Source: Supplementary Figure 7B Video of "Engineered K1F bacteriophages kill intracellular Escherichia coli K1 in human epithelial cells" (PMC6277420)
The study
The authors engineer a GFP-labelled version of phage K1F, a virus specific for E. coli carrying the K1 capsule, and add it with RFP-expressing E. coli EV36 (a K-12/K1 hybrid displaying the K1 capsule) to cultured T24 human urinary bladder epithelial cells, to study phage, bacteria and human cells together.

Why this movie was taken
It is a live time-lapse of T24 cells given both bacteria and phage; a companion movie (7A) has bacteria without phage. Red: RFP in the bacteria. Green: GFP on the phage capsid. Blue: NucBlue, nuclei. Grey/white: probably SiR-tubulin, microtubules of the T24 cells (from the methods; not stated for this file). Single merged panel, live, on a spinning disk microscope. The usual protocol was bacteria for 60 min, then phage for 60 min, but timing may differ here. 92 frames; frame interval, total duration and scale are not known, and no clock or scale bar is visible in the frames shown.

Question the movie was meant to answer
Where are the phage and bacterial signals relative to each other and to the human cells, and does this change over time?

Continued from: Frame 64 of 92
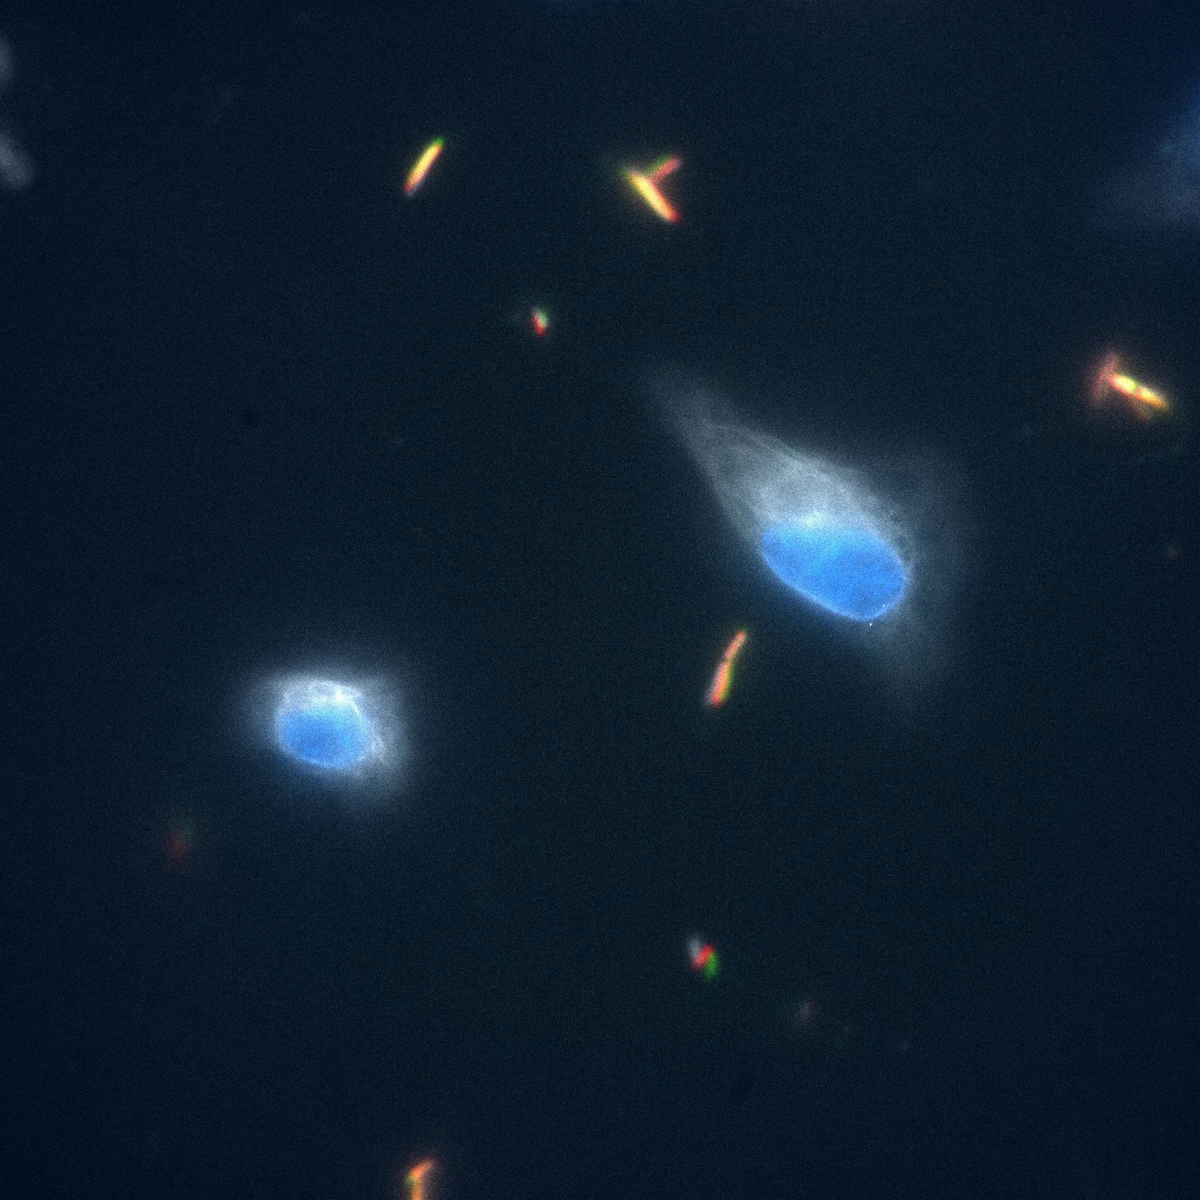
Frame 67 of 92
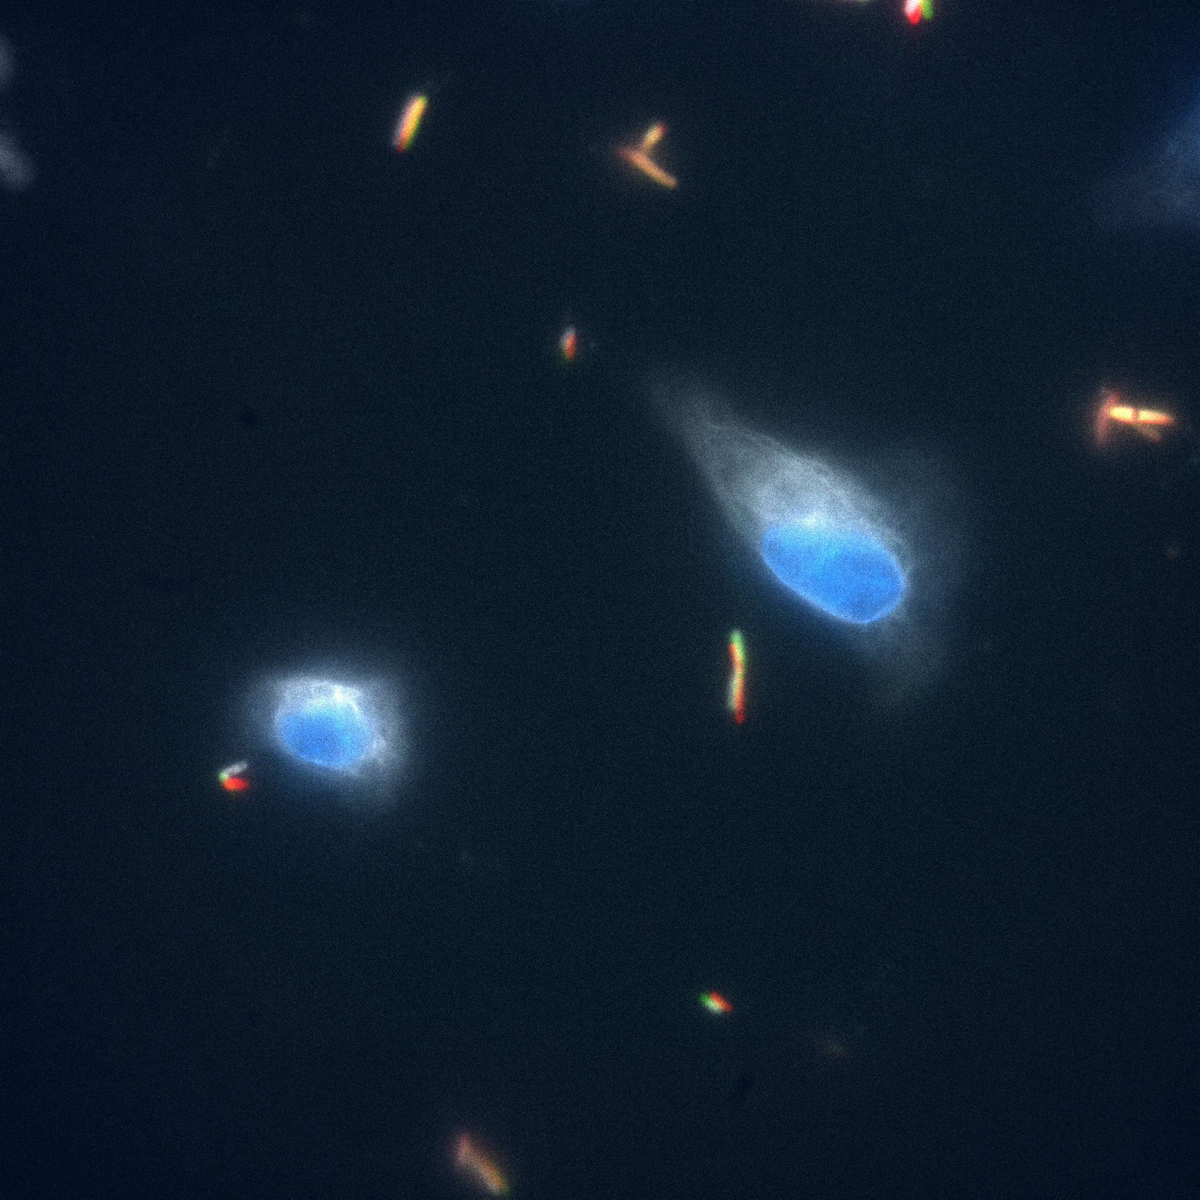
The bacteria are still free, and the joined cells beneath the elongated T24 cell show no sign of tethering. The end nearest the T24 cell sweeps widely: midway, RFP and GFP overlap at the far end but splay at the near end, as expected if the rod pivoted between exposures. It then swings back upright, its two signals now shifted along its length, without touching the nuclear flank. Its approach has therefore stalled, which fits chance diffusion.

A dim bacterium near the compact T24 cell rises into focus and moves close to its edge, where RFP and the probable tubulin-channel copy form a V. It is still turning, so adhesion is not established.

In the clump, the third bacterium swings out and returns across the pair's end, still RFP-rich; the sharper gap in the pair fits an unseparated division site. Upper rods drift away from the T24 cells while the small bacterium near the process moves toward it, so one uniform flow is unlikely. No lysis or uptake is visible, and the elongated cell's nucleus shows no further displacement.

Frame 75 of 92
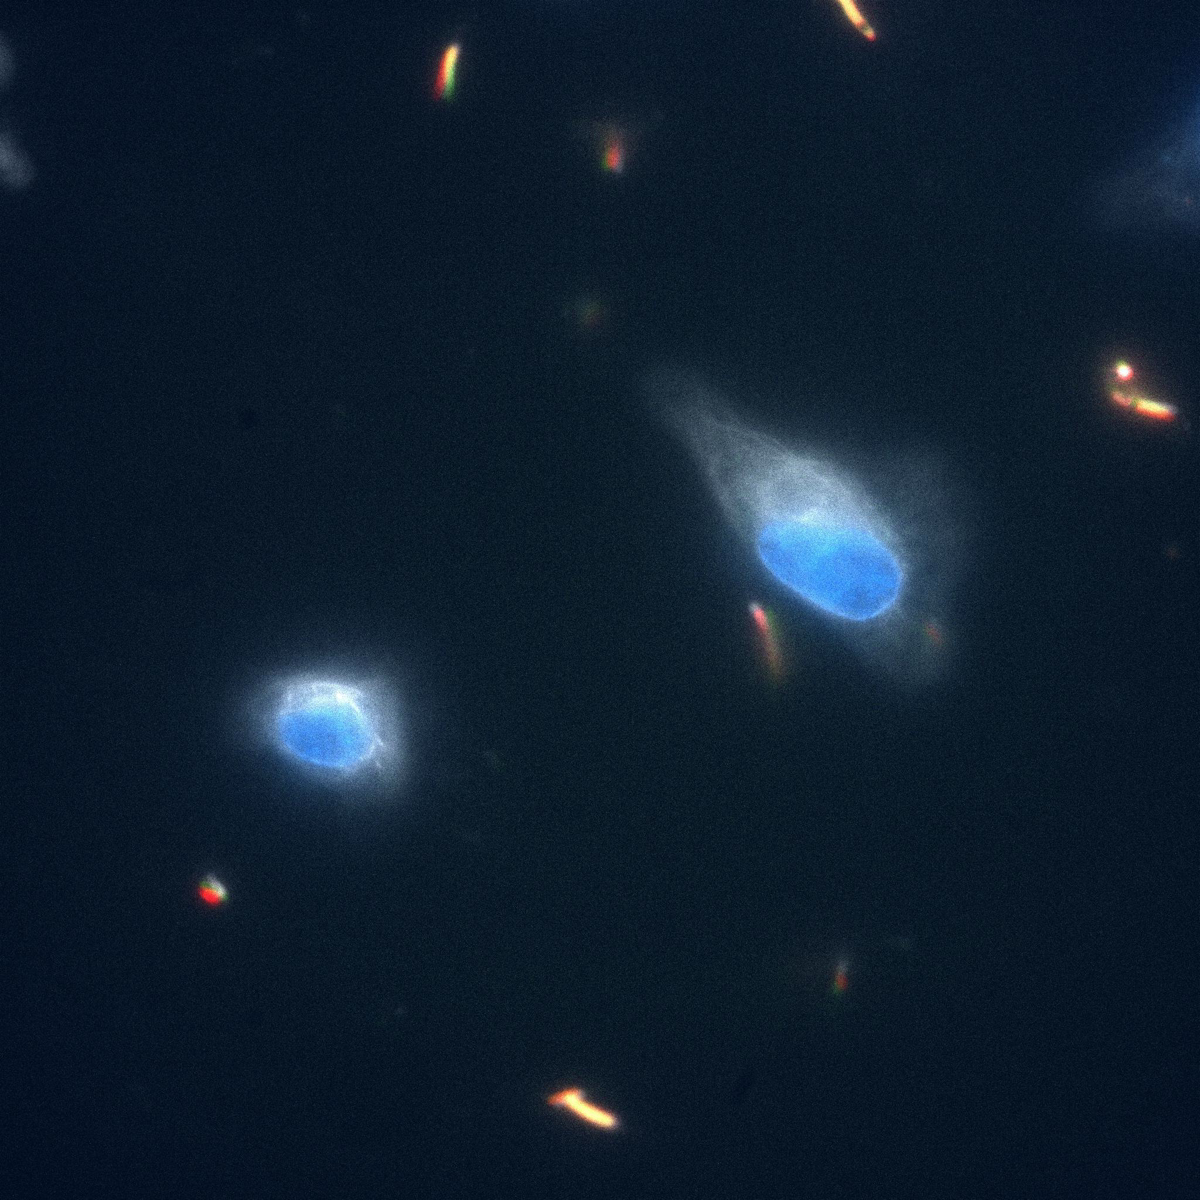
The bacteria are still mostly suspended, and the joined cells beneath the elongated T24 cell make their closest approach of this stretch. One end lingers just off the nuclear flank while the other swings, then dims as the rod tilts out of focus. A brief tether is possible, but the near end also shifts, and no uptake is visible. The bacterium that neared the compact cell blurs and probably reappears farther away, so it had not adhered.

In the clump, the third bacterium turns end-on into a compact spot, bright in every channel. Its GFP still stays lower relative to its RFP than in the pair, so a lower capsid load remains plausible across this change of tilt, although the gap between them is narrower here.

A faint RFP and GFP speck now overlaps the elongated cell's thin margin. It could be a bacterium above, beneath or inside the cell, most simply one drifting out of focus. That margin has formed a broad lobe beyond the nucleus while the nucleus edges back toward the process, so the edge is spreading without the cell clearly migrating; no lysis is visible.

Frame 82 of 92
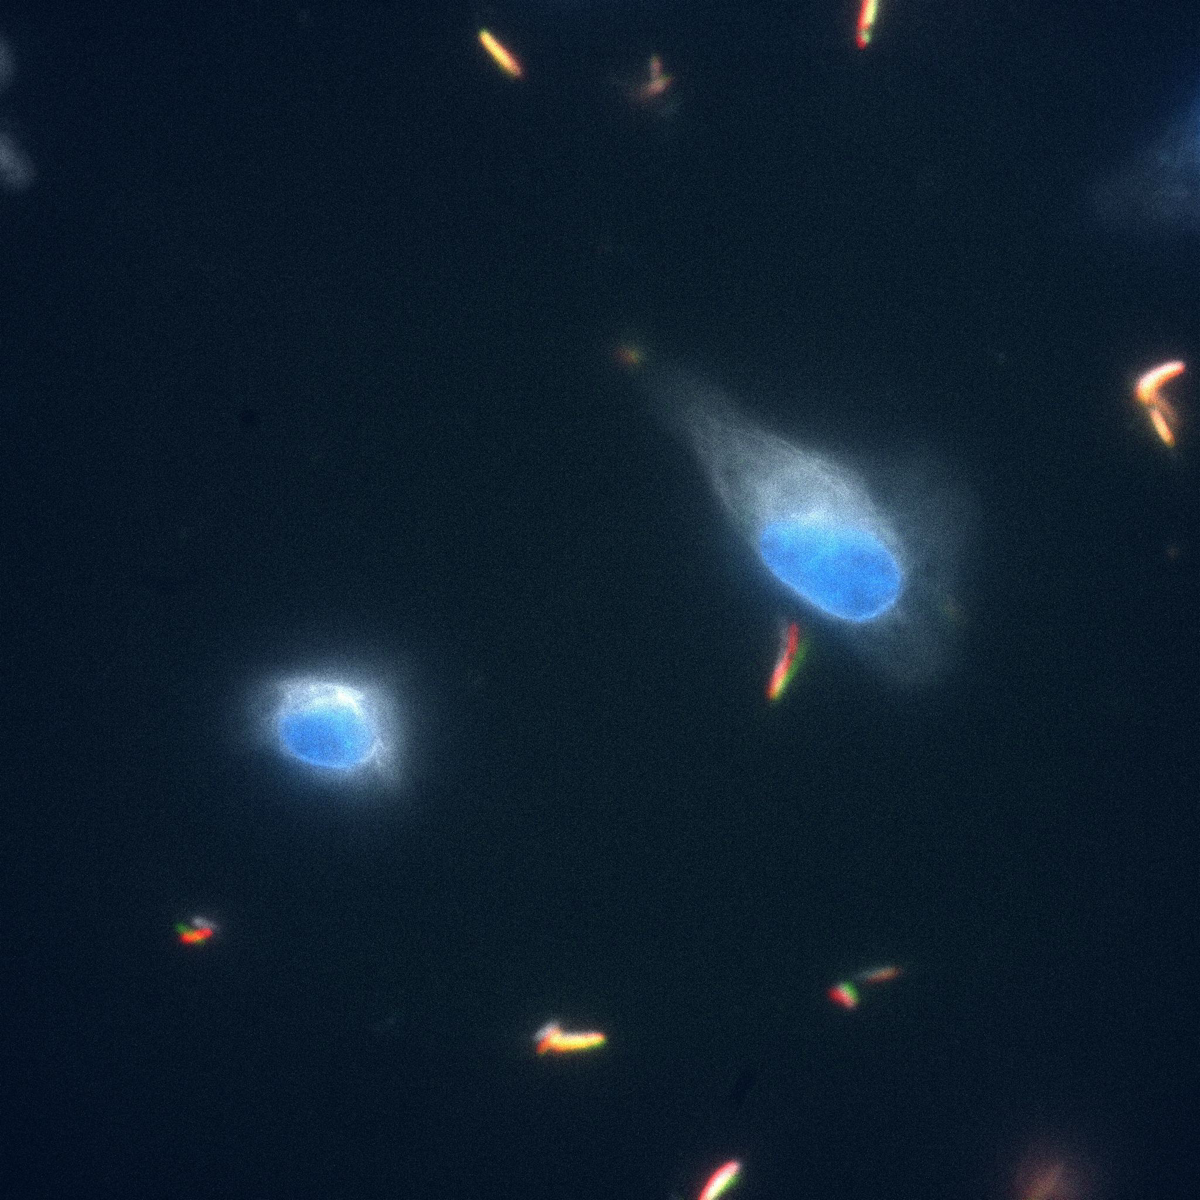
The bacteria still tumble, but two associations with the elongated T24 cell now deserve attention. The joined bacteria beneath it slide along the nuclear flank without moving away. Their far end swings across, then both ends hold nearly still just off the nucleus late in the interval. That makes weak contact with the cell's thin, poorly labelled edge more plausible, though a short pause in free diffusion would look the same.

The faint speck over that cell's opposite margin shifts much less than a body length while free rods travel farther. It may therefore be held on, beneath or inside the cell, but it is too dim to tell, and uptake is not shown. Another blurred bacterium drifts close to the process tip.

In the clump, the third bacterium blurs, then lies side-on, bright and in focus, yet its GFP is still low for its RFP compared with the pair, which again fits a smaller capsid load. Two bacteria far below the cell meet or overlap, then lie nearly end to end. No burst is visible. The elongated cell's margin reaches its widest spread beyond the nucleus, while both T24 nuclei stay smooth.

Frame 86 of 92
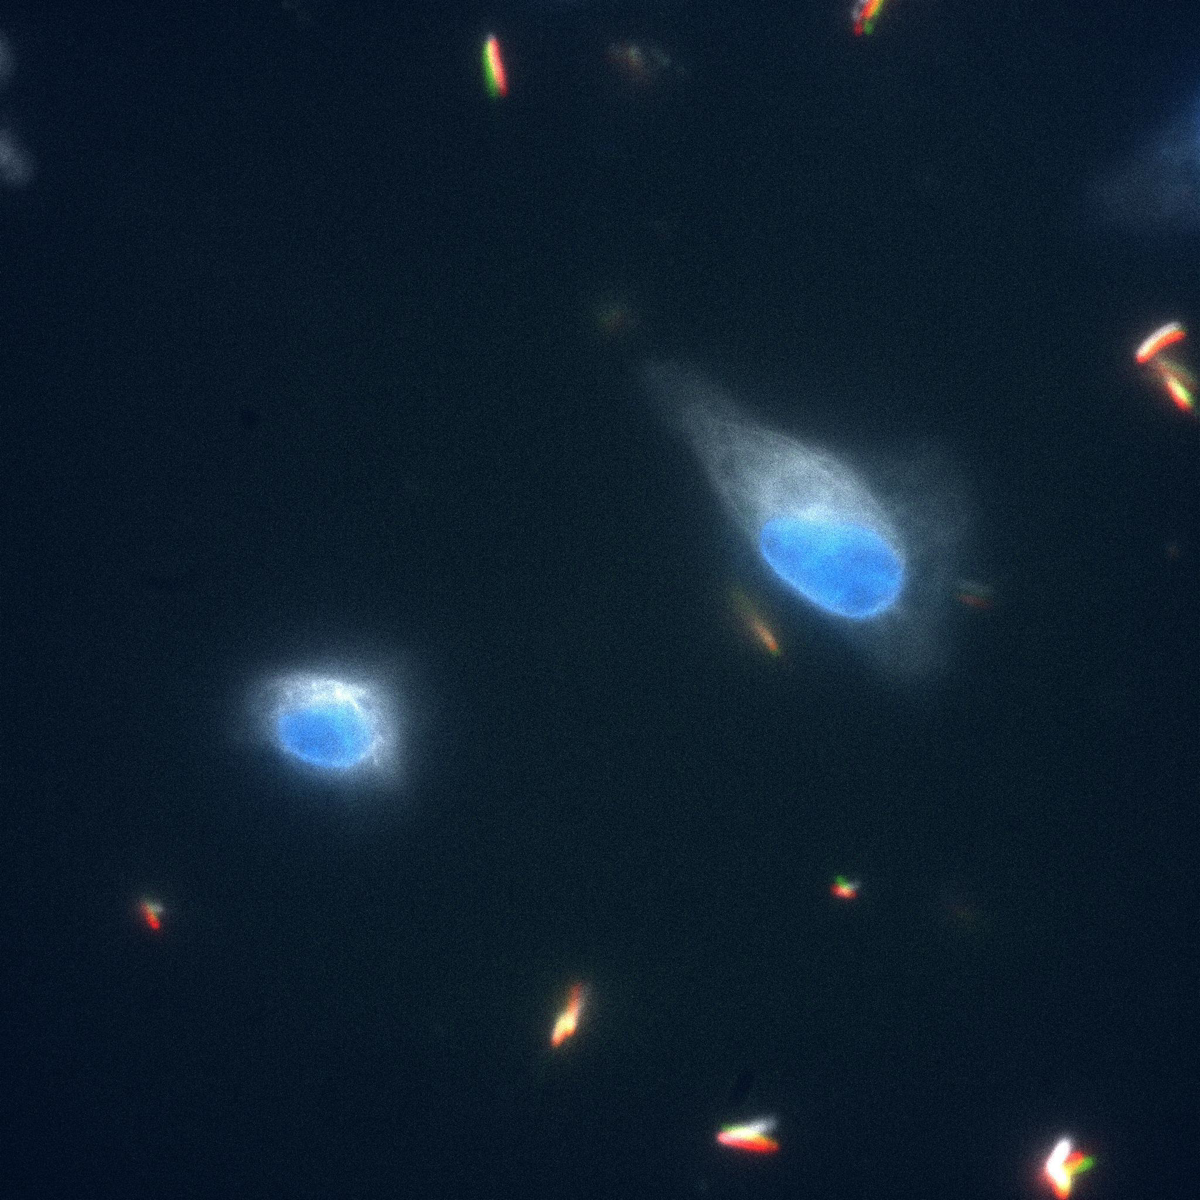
The bacteria remain mobile beside the T24 cells, and the faint speck over the elongated cell's margin now proves to be one of them. It sharpens into a short rod carrying RFP and GFP, shifts toward the cell's outer edge, then splits into displaced RFP and probable tubulin-channel copies. It is therefore moving between exposures, which weakens my suggestion that it was held in place; a bacterium drifting above or below the thin margin is more likely than one taken up.

The joined bacteria beside the nucleus dim, swing and slide along the flank toward the process, with both ends moving. A fixed tether is thus unlikely, although weak, transient contact remains possible. The bacterium near the process tip fades as it drifts away, and the two that met far below separate, so neither encounter produced lasting adhesion.

A bacterial group far below comes sharply into focus with capsid-channel signal. No burst is visible, and T24 nuclei stay smooth. In frame 86 both T24 cells jump together by less than a tenth of the joined bacteria's length, a small jolt to the dish or stage rather than cell movement.

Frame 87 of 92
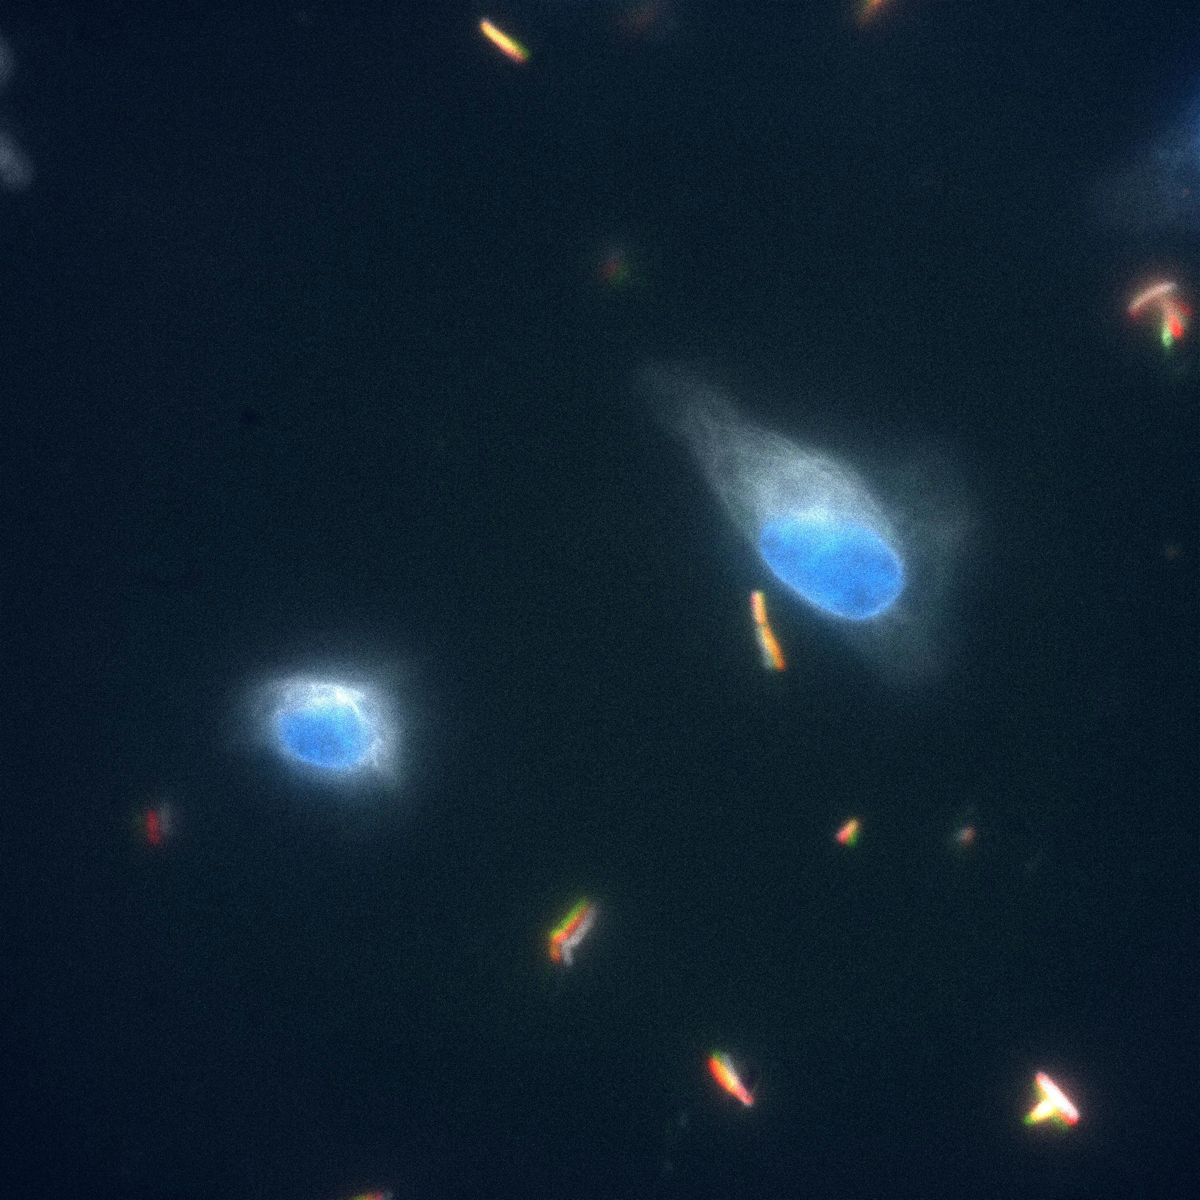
The suspended bacteria are now carried together by the medium. Over one frame, most of them, from the groups far below the elongated T24 cell to the dim one near its process tip, move the same way by about a body length, while the two T24 cells only settle back from the small jolt of frame 86. That is a current, not stage movement, and it qualifies my earlier argument against shared flow. Diffuse capsid-channel haze also rises across the field in the same step. The simplest reading is that the jolt stirred the dish and brought in medium whose fluorescence had not been bleached, so the haze is dissolved or finely dispersed material; a sudden phage burst would be local, and none is seen.

The joined bacteria beside that cell's nucleus are the exception: they sharpen and swing more upright but do not travel with the others. Their RFP and capsid-channel signals overlap, and the probable tubulin-channel copy splays away only at the far end, so they pivoted near the end closest to the nucleus. This revives weak contact with the T24 cell, although slower fluid beside it could also spare them.

The bacterium over the opposite margin is no longer visible; drift or defocus explains this more simply than lysis or uptake.

